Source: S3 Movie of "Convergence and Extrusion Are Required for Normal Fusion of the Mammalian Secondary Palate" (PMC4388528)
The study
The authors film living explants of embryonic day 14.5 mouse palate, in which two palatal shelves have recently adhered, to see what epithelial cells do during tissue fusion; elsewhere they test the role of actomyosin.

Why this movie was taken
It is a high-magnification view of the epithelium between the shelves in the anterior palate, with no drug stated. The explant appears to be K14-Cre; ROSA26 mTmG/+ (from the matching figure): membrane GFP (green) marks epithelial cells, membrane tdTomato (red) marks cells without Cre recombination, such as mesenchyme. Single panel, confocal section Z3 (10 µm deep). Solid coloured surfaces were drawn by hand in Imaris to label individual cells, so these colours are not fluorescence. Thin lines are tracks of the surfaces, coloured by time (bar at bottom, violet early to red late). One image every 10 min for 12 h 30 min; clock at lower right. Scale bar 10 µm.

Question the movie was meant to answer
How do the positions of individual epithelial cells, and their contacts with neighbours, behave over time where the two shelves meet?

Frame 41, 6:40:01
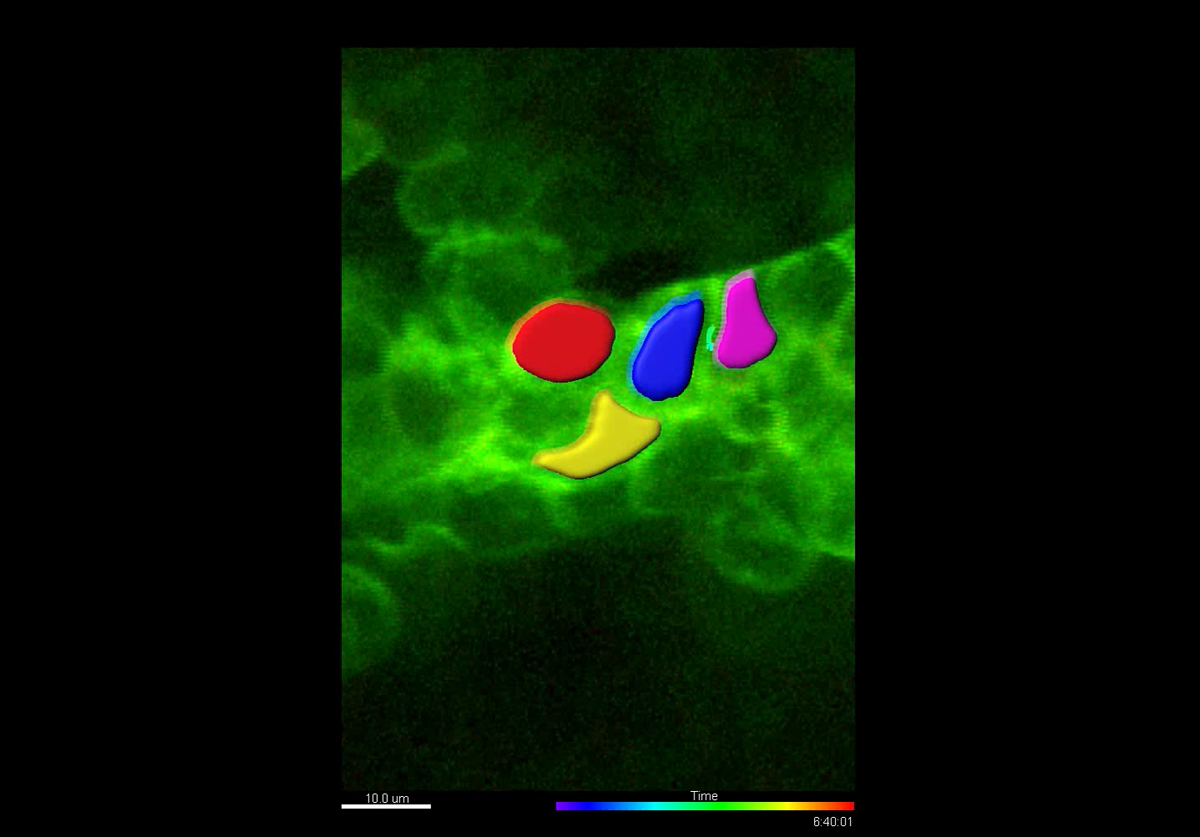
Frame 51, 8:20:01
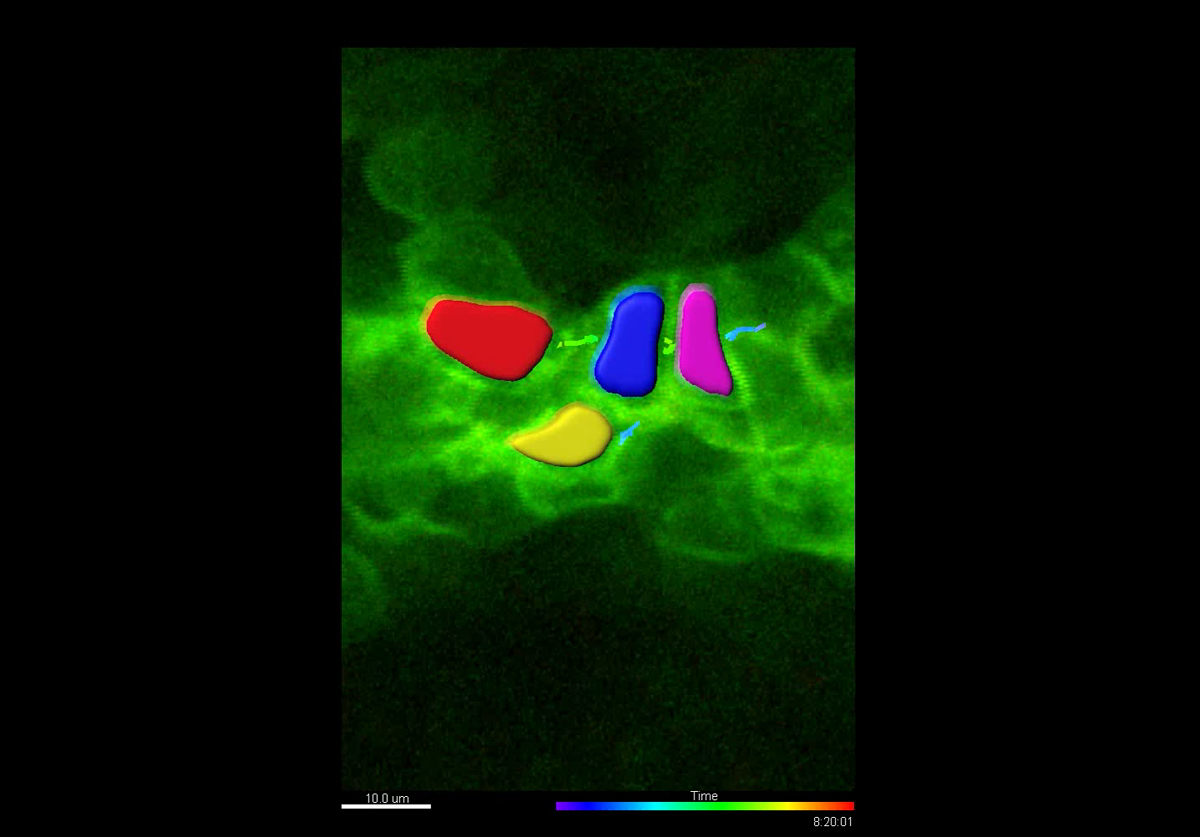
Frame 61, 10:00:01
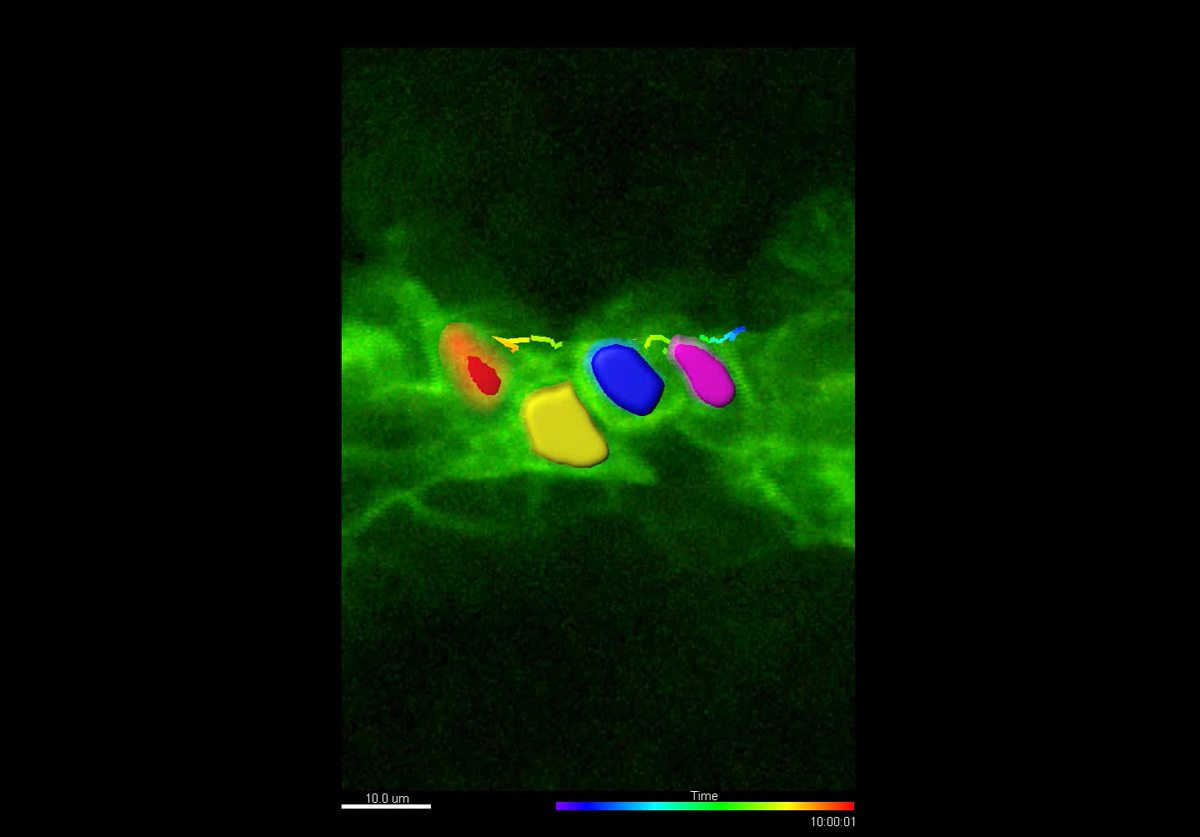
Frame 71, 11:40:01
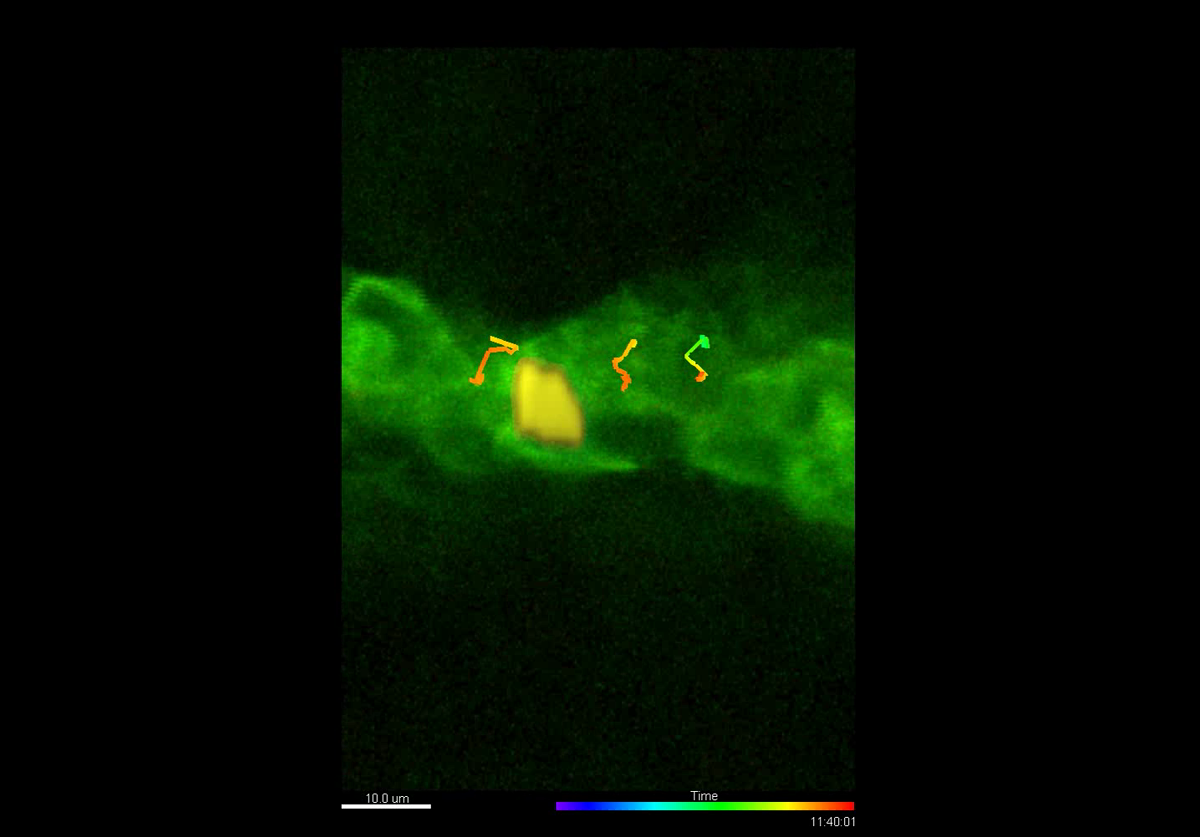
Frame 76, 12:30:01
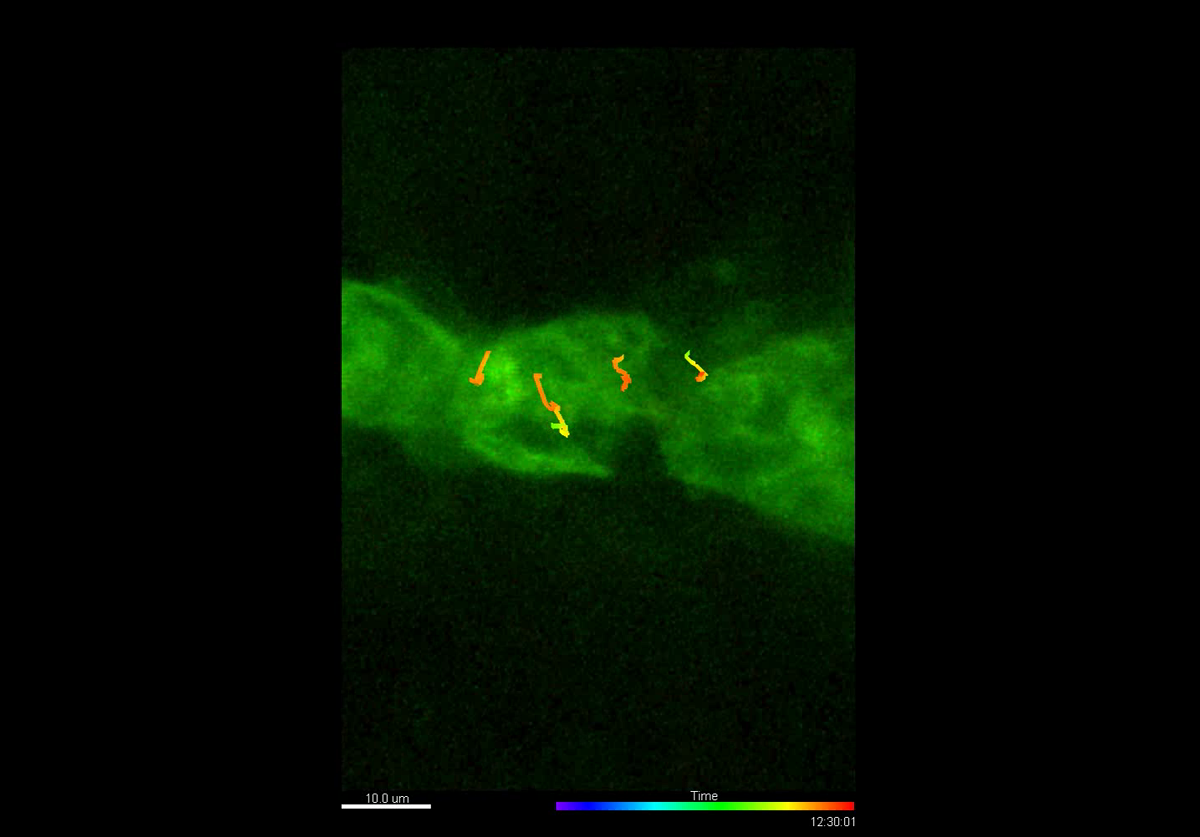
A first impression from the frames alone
A rounded, GFP-rimmed cell loses its outline within about 20 min while nearby edges stay sharp. Seen: the former partner shortens from a tall column (about 9:30) to a rounded profile with a bright GFP rim (10:20-11:00). By 11:20 its marker is gone and only diffuse GFP texture remains there. The spindle-shaped border on the pocket-far side and the domed cell at the end of the band keep crisp membranes at 11:20, so a general loss of focus or bleaching is a poor explanation. The fourth cell also shortens before its marker disappears. Inference: rounding followed by fast local loss could be extrusion or a quick move to another depth. Death, local tilt or simple loss of traceability remain possible. The notes record the loss but not the rounding that precedes it.

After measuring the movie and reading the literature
Rounded seam cell fades as nearby outlines fade
A cell in the fusing mouse palate rounds up and then loses its sharp outline, but the unpainted version of the same recording shows that most outlines in the fused part of the seam fade over the same few hours, so a shift in depth is a likelier explanation than one cell being squeezed out, although this could not be tested directly.

The deciding test, looking one section above and below, cannot be run with the released movies, so the cause below is inferred. What can be checked is the cell itself. Painted surfaces hide it here, but S1 Movie is the same field and depth without paint, 15 frames ahead.

The rounding is real in this one cell. A tall cell becomes a ring about 11 µm across and stays so for roughly an hour. The loss is real too: rim contrast falls from 2.16 to 1.35 between frames 66 and 69, a little more slowly than claimed, with parts of the border still traceable after the marker ends at 11:10. Three of three reference structures, the spindle border, the domed cell and an adjacent dark compartment, keep their edges, so a uniform blur is excluded.

The cell was not singled out, however. Counted along the fused seam, ring-like outlined cells fall in five of five length bins, from 37 at frame 40 to 10 at frame 61 and 2 at frame 79, while the far-left arms keep theirs. The right half empties by about frame 61 and this cell's half by frames 73-79. This is not a clean wave: the red cell on the left lost its outline before this one, the magenta cell on the right lost only part of its rim, two bins rebound, and an adjacent region on the left also declines. The fastest loss coincides with the largest consecutive dimming of the whole field, 14.7% then 9.7%, and dimming may itself cost the detector some cells.

The cell does not shrink to a point, no rosette is seen, and diffuse membrane signal of similar extent remains. That argues against the extrusion illustrated in Fig 6, but extrusion along the viewing axis, or death suggested by a bright internal spot, is not excluded.

I put about 65% on the section sliding from mid-cell to face-on membrane as this part of the seam shifts in depth. The source paper's 3D tracks show collective movement of seam cells toward the oral surface, which could do this; tilt, drift or local optical loss would look alike in one plane. A later paper from the same group says this preparation shows only superficial cells. Fig 1R already outlines the cell in its compact state. What remains unreported is one cell rounding before it fades, in one explant, which I rate as low interest.

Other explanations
1. Extrusion of this cell (about 12%). For: rounding, bright rim, a bright internal GFP spot (frames 60-67), extrusion frequent in this tissue (101 events). Against: no rosette seen, no area collapse, no closure by neighbours. Extrusion along the viewing axis could look like a change of depth, and no test here excludes it.
2. Death in place (about 6%). For: internal bright spot. Against: no shrinkage, fragments or blebs seen; a similar spot lies in the red cell at frame 54. Needs caspase and nuclear markers; unavailable.
3. Optical loss alone, by bleaching, scattering or dimming (about 17%). For: -14.7% and -9.7% whole-field steps at frames 68-69; this cell's box dims 32% (frames 67-70), as do the spindle (32%) and yellow (28%) boxes. Against as sole cause: spindle, dome and dark-lumen compartment keep normalised contrast.
4. Hand-marking artefact, for the marker only: the yellow surface straddles a sharp membrane border from frame 66, so surfaces are not exact outlines; the rim loss itself is in unpainted S1.

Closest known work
Nearest: PMC4388528 (source, opened in passages): same explant, collective oral displacement of seam cells and frequent extrusion; does not discuss this cell's rounding or loss. PMC9188751 (opened, passages): says imaging whole explants from the oral side showed only the most superficial cells; seam cells stream as trails to oral and nasal surfaces, and extrusion is mostly apoptotic. Different view (sagittal slices). PMC6562562 (opened, passages): K14-GFP unpaired shelf; bulging precedes migration, and GFP disappearance was not evident at the moving boundary, though some cells lost the label after migrating. Left as new: only that one seam cell was round for about an hour before its outline went; no mechanism.

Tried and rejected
Strict right-to-left relay: narrowed, because the red cell on the left went before blue, the three right bins fall together and two bins rebound. Red-channel texture as a z-step detector: fixed pattern dominates. Sharpness kymograph over S1: dominated by dim left columns, not used. Marker shapes as cell shapes: unsafe. After about frame 70 the ring tracker wanders for blue and locks on other structure for magenta. Sharpness variance for blue stays 26-28 until 70 and falls to 16 only at 71, later than rim contrast; this speaks against a sudden loss at 68. Checks returned nothing and were rerun as 16 and 35.

